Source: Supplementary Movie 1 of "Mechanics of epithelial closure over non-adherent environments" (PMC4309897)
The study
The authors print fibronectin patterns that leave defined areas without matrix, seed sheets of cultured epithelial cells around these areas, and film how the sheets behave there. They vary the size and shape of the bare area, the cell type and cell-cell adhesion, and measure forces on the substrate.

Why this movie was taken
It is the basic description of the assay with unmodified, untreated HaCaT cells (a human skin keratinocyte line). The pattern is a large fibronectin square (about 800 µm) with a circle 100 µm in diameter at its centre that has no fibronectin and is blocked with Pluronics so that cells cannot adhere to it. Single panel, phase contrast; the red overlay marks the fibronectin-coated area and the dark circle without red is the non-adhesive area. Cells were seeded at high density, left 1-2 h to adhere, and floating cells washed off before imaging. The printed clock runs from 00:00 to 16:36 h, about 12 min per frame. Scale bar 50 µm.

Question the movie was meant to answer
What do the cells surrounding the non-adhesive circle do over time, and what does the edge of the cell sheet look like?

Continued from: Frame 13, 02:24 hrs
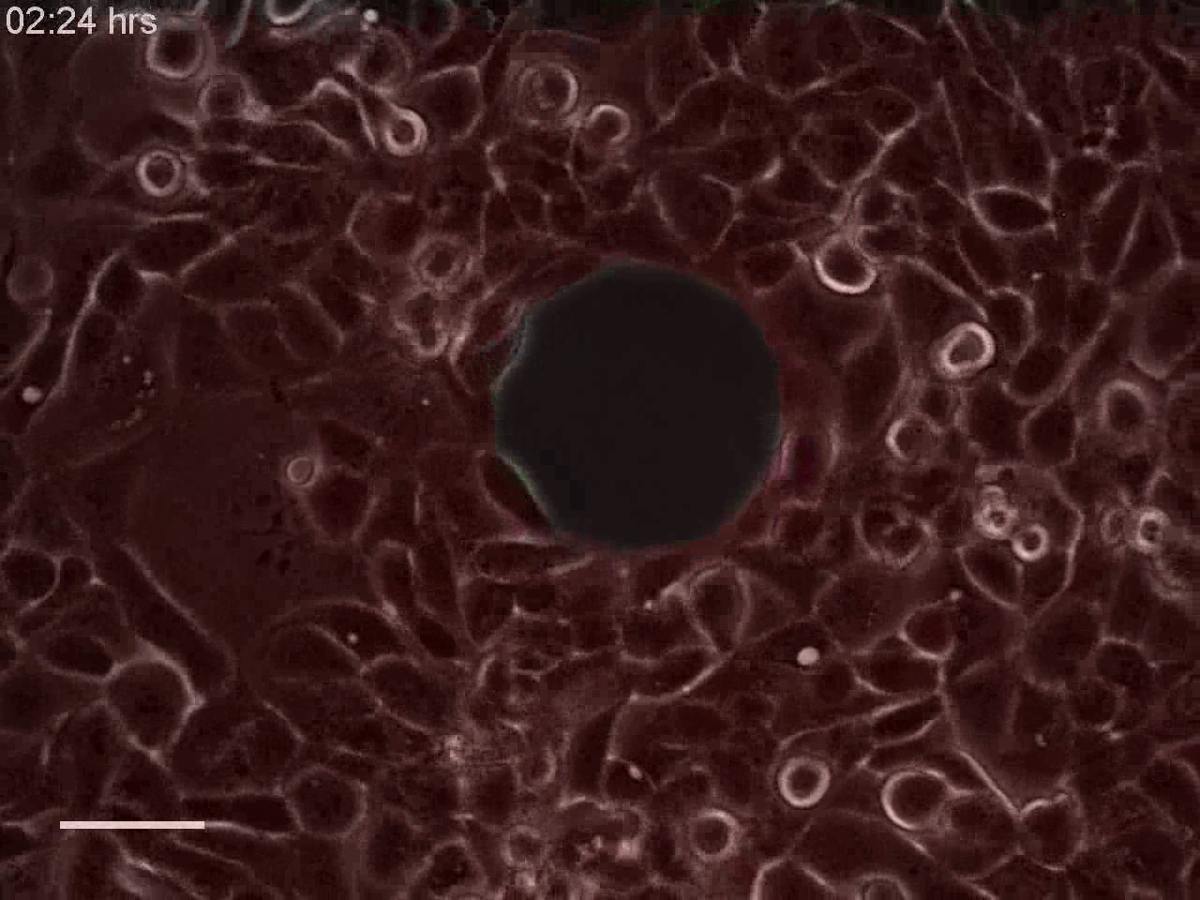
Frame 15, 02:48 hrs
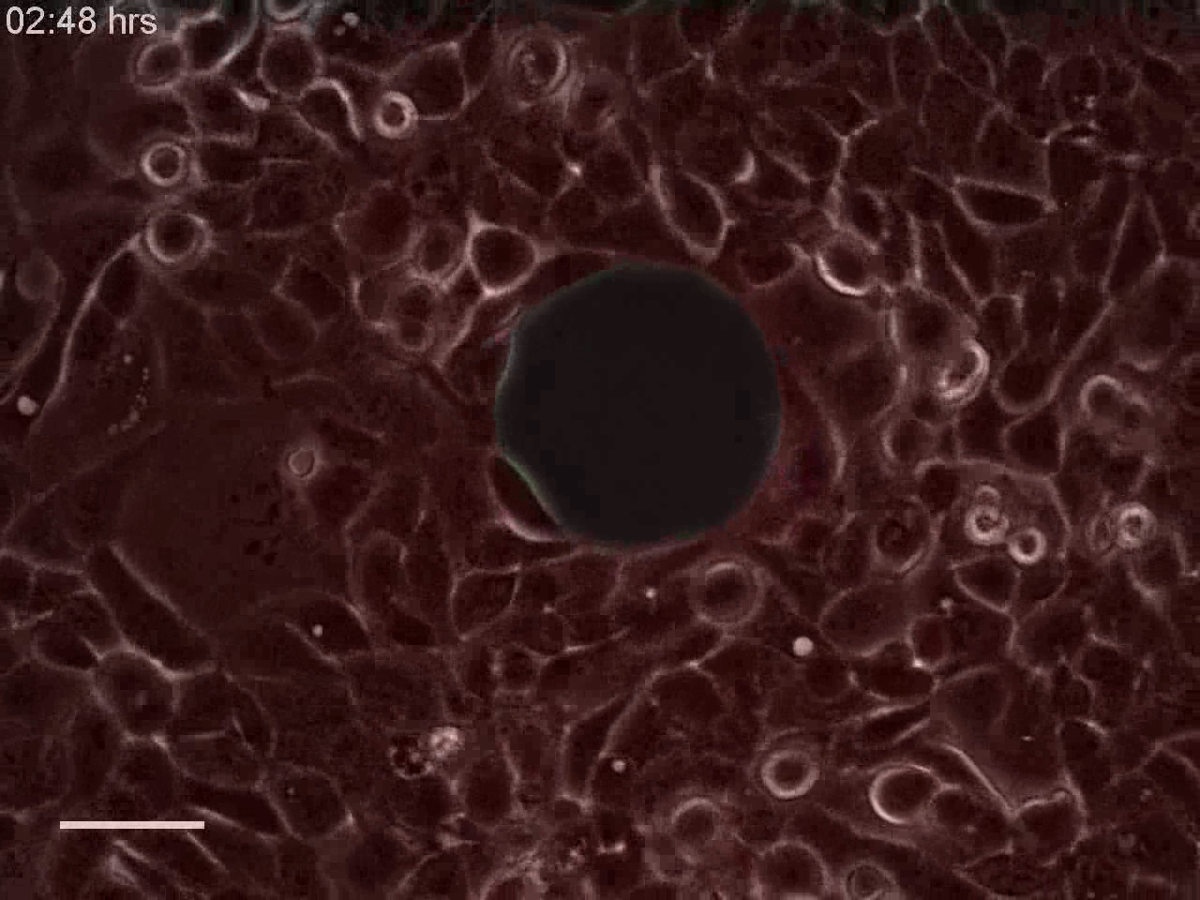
The keratinocytes are still organising themselves along the rim without carrying the sheet over the bare circle. On the right, the formerly round overhanging cell can no longer be told apart as a separate bulge. A flat cell with a long margin roughly parallel to the boundary now occupies that place, probably because integrin grip and junctions with neighbours have drawn it into the layer. The lower-left chord persists for another 24 minutes, and the notch at the upper left has smoothed. Both fit tension shared along the edge, but a plumper, bright-edged cell behind the chord means that crowding could also contribute.

Far to the right, a rounded cell elongates and pinches by 02:36, then becomes a duller, two-lobed pair, very probably cytokinesis followed by re-adhesion. Nearer the circle, a bright round cell loses part of its sharp outline by 02:48. It may be starting to spread, or it may only be overlapped by the cells around it. A flat cell in the upper left passes through an oval shape and rounds up, perhaps entering mitosis.

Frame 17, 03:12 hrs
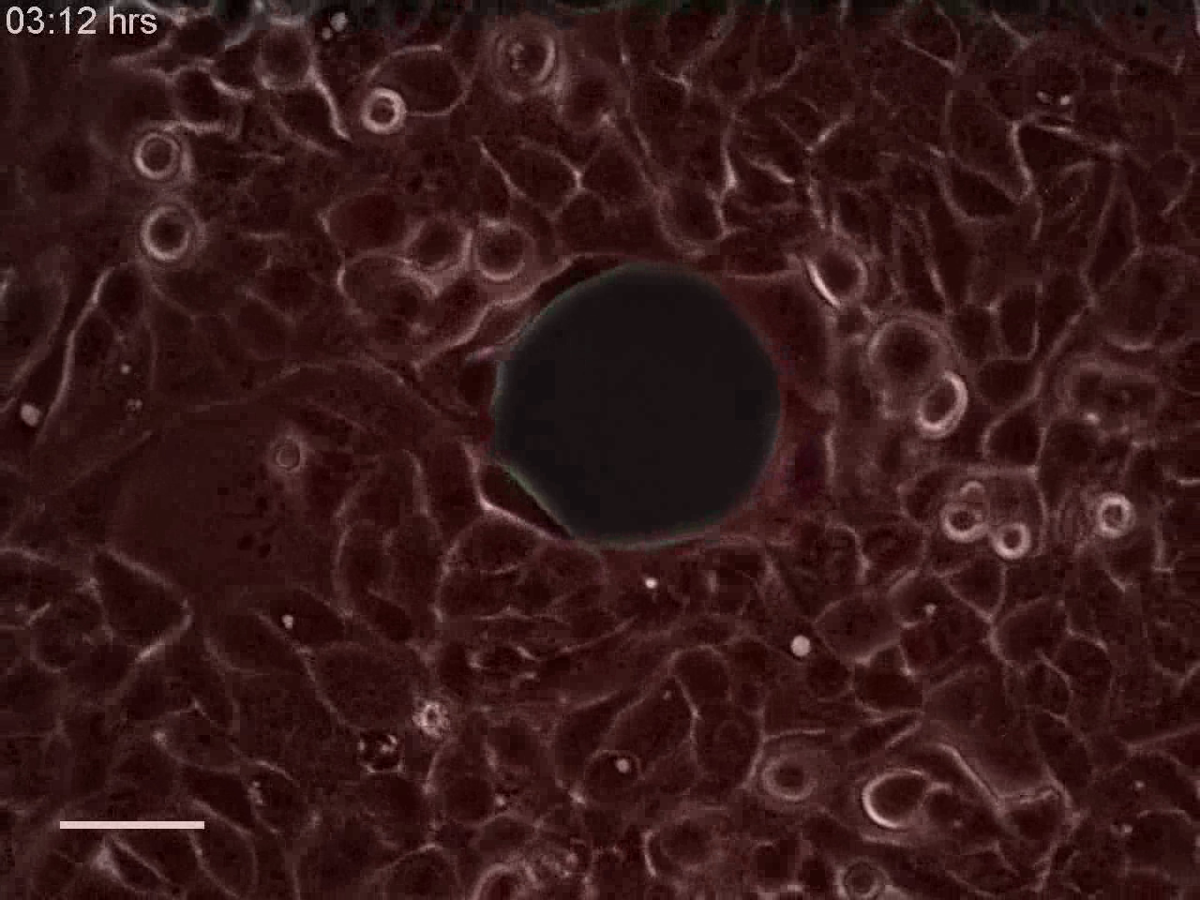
The keratinocytes are holding a smooth edge around the bare circle without crossing it. At the lower left, the chord has now lasted about an hour and is straighter, and the cell behind it has become flatter and more angular. That favours tension along the edge over crowding, although a cell stretched between fibronectin anchor points would look similar. At the upper left, long, thin cell profiles lie along the rim, as if cells there are being aligned by a shared edge.

Just below the circle, a rounded cell gives way by 03:00 to a smaller oval body nearer the rim, then to flat cells by 03:12. This could be division followed by re-adhesion, or late spreading. To the right, a flat cell becomes large and round by 03:00 and stays undivided, perhaps entering mitosis. The small bright cell beside it is a compact, sharply outlined oval again, so it has not spread.

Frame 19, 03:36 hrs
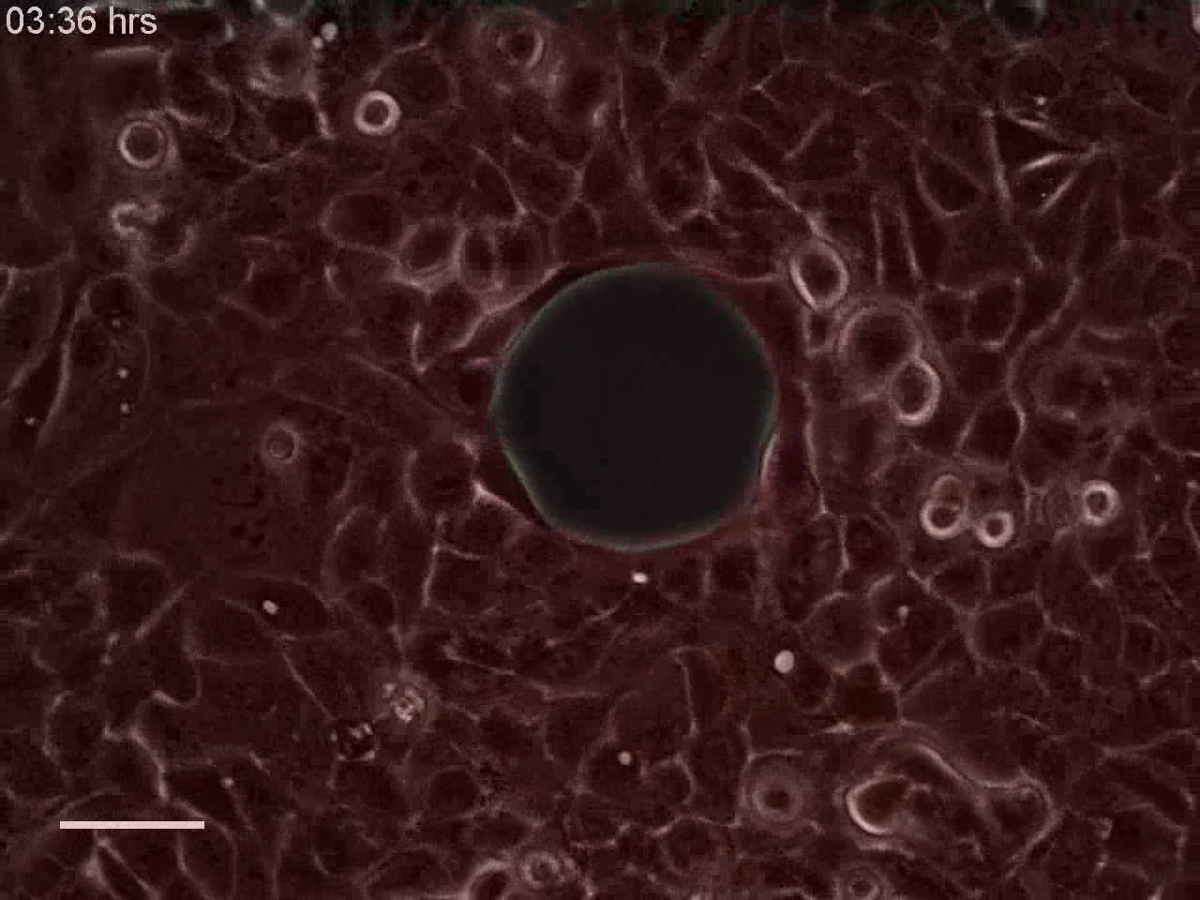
The keratinocytes are exchanging one short edge span for another, without closing the bare circle. On the lower right, by 03:24 a cell shows a bright margin cutting slightly inside the printed curve, and it persists at 03:36. On the lower left, the long chord has shortened and the rim there has become rounder. Spans thus form and relax locally, which argues against a stable cable around the whole rim so far.

Many cells to the right have shifted a few micrometres toward the circle, and many to the left away from it. Collective flow could therefore push one side over the boundary while drawing the other back, although drift of the field could contribute.

Above and left of the rim, a rounded cell becomes a pair by 03:24 and two duller neighbours by 03:36, very probably cytokinesis and re-adhesion. A rounded cell far to the left is now lobed beside a duller body; division is possible, as is blebbing. The large round cell on the right is still undivided.

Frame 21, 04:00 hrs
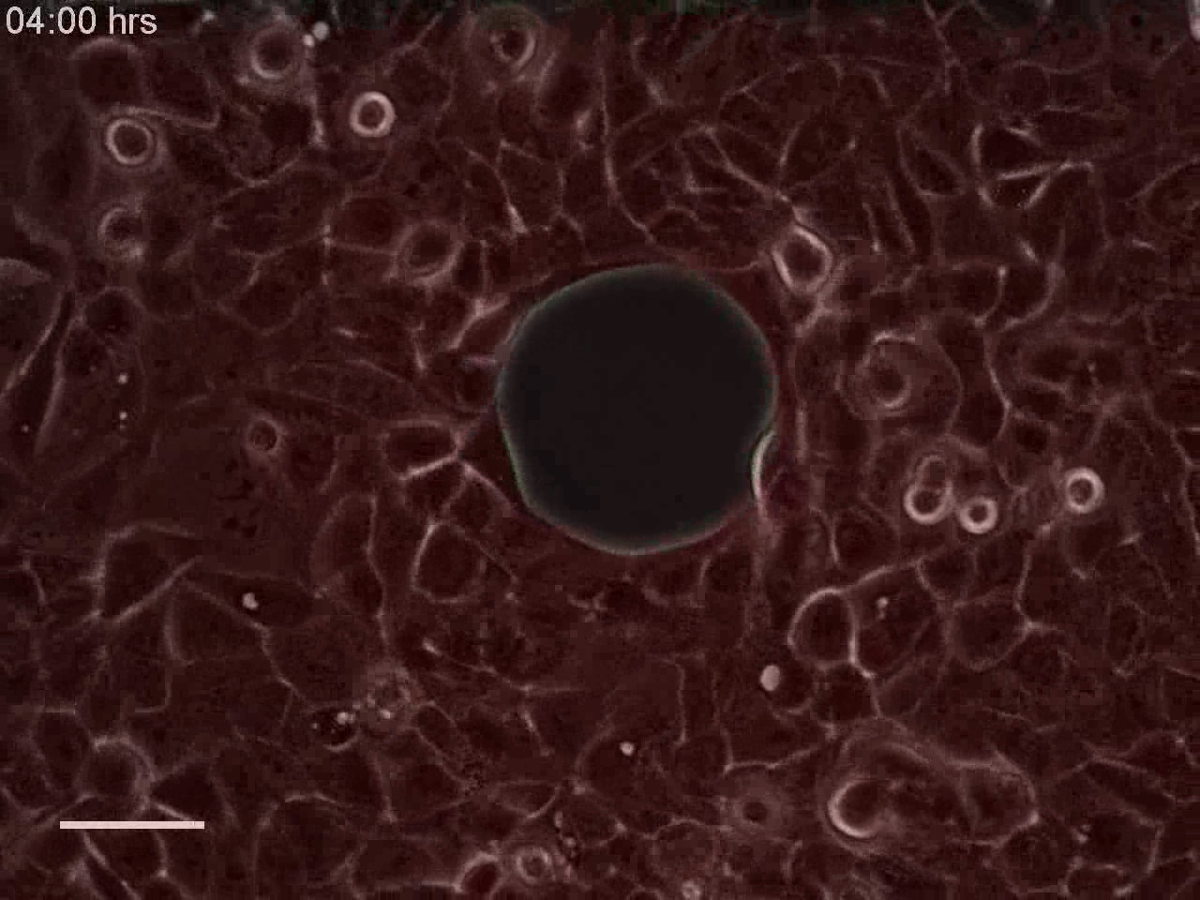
The keratinocytes on the lower right of the rim are now being pushed out over the bare circle, without gaining a foothold there. The bright margin that I read as a short span has swollen into a convex lobe by 03:48, larger at 04:00, so a bulging cell fits better than a taut chord. Its bright edge suggests a thick, poorly spread cell body, pressed outward by neighbours or by its own contractile cortex. The rest of the rim still largely follows the matrix boundary.

Cells right of the circle keep moving toward it and many on the left away from it, by a few micrometres, while some far-left and lower cells barely shift. This unevenness favours collective flow over field drift, and such flow could load the bulging side.

The large round cell on the right breaks up into duller, lobed bodies by 03:48 and flatter profiles by 04:00. Division or respreading is possible. The compact cell beside it also dims, probably spreading at last. Below right of the circle, a polygonal cell becomes rounder and brighter-edged.

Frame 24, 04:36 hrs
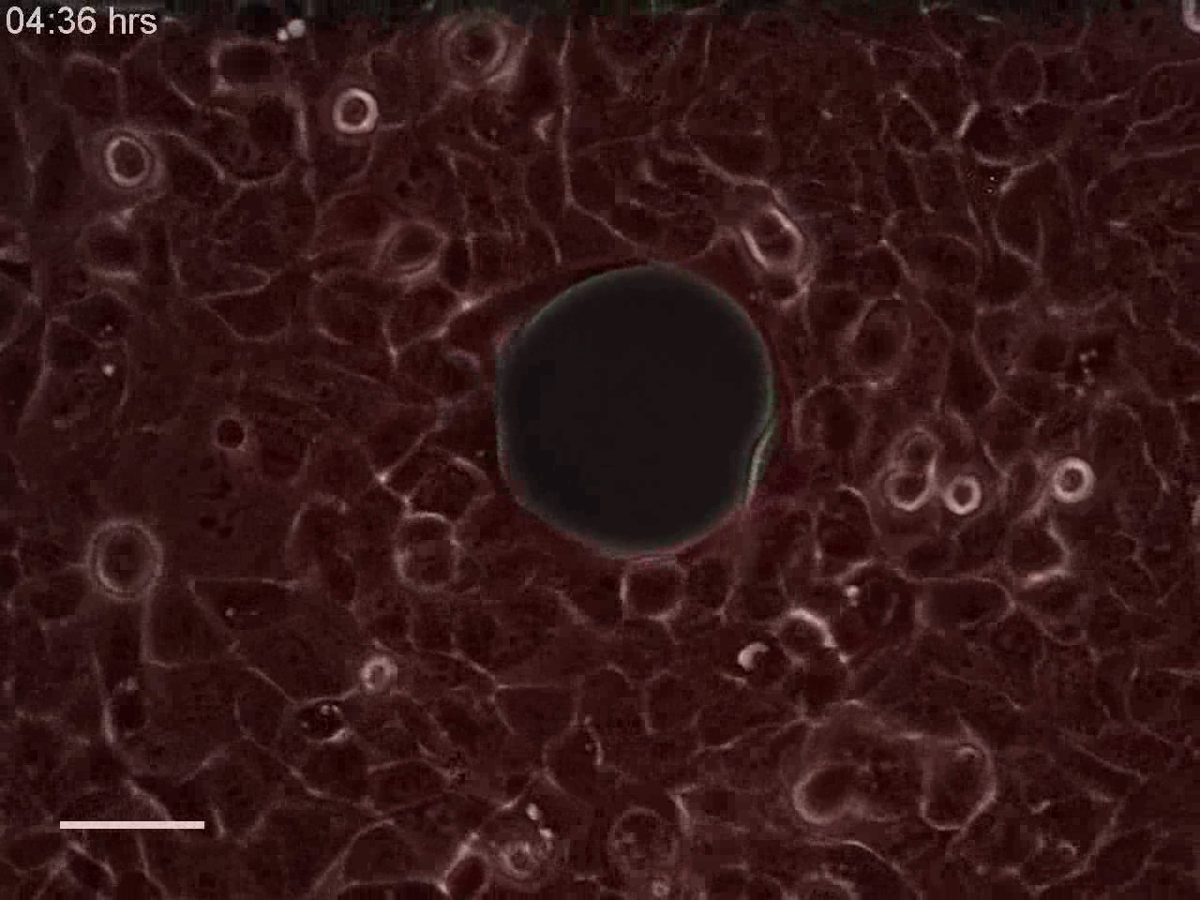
The keratinocytes are pulling a failed overhang back to the rim while the sheet streams past the bare circle. The convex lobe on the lower right persists at 04:12, then flattens to a thin bright margin close to a chord by 04:36. Cortical or edge tension and junctions with anchored neighbours could do this. Cells on the right still move toward the circle, so flow alone does not explain the lobe, weakening my earlier suggestion that it was loading that side. The circle stays fixed while cells on both sides shift the same way by several micrometres, which supports collective flow over field drift.

Below right of the circle, the bright-edged cell narrows between its neighbours, and by 04:36 only one side keeps a bright margin. It could be flattening back into the layer, being squeezed by its neighbours or starting to leave the sheet. A bright granule beside it is separate and was already there before the cell rounded. Far left, a cell rounds up by 04:12–04:24 and stays round, probably entering mitosis. Just below the rim, another cell becomes compact and sharply outlined.

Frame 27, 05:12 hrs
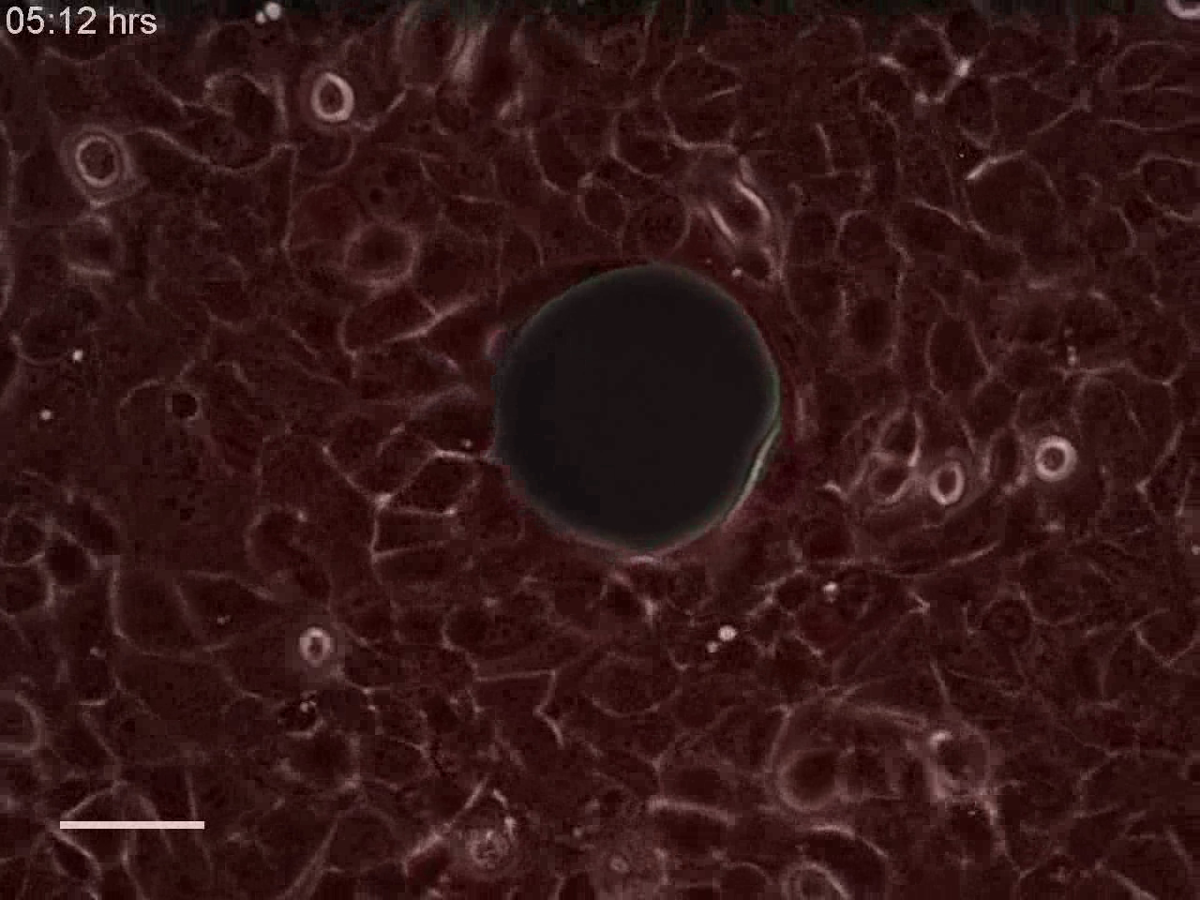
The sheet is flowing past the bare circle faster on its left than on its right, while the edge itself neither crosses nor closes. Over 36 minutes several cells to the left and below left move about 15-20 µm away from the circle, but round cells on the right move toward it by only about 6 µm. Beside the left rim, cell borders now run outward from the edge, with a small cusp where one meets it. This fits junctions pulling on edge cells that stay anchored near the boundary, though the forces are inferred. The lower-right span persists.

The far-left round cell becomes a pair by 04:48 and flattens by 05:00, supporting mitosis followed by re-adhesion. Below right, the formerly bright-edged cell has lost its outline and remains a small flat polygon among its neighbours, which argues against extrusion. The granule beside it changes from a crescent to a large and a small piece, and is probably debris riding on the layer. The compact cell below the rim loses its outline by 05:00, leaving a bright cap that fades by 05:12, probably as it respreads.

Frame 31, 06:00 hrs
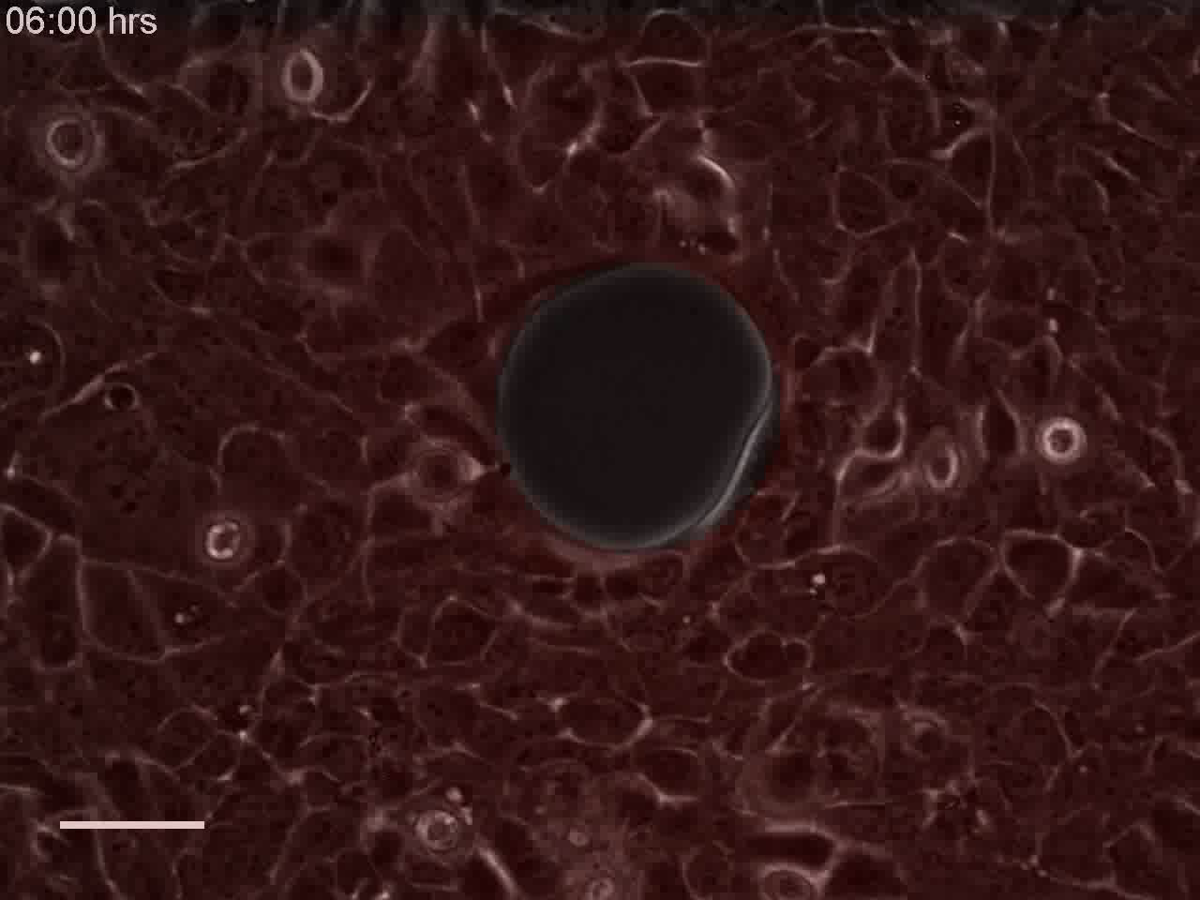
The keratinocytes at the lower right are now carrying a short stretch of sheet over the bare surface. Their bright margin lengthens from roughly 35 to 55 µm and moves inward gradually, from about 3 µm inside the printed curve at 05:12 to 6 µm at 05:36 and 9 µm at 06:00. It stays nearly straight, unlike the earlier convex lobe, which favours tension between anchored ends over a bulging cell, probably through actomyosin coupled across junctions. A single stretched cell is still possible. Round cells to the right now drift mostly along the rim, but the layer just behind the edge moves about 5 µm toward the circle, so a push from behind could also contribute.

On the left, a vacuolated cell moves about 20 µm farther away, while the rim holds. A polygonal cell beside that rim rounds up by 05:48 but stays linked to the edge by a bright point, perhaps entering mitosis. A round cell farther below left jumps about 30 µm in 12 minutes, so it probably rides loosely on top of the layer.

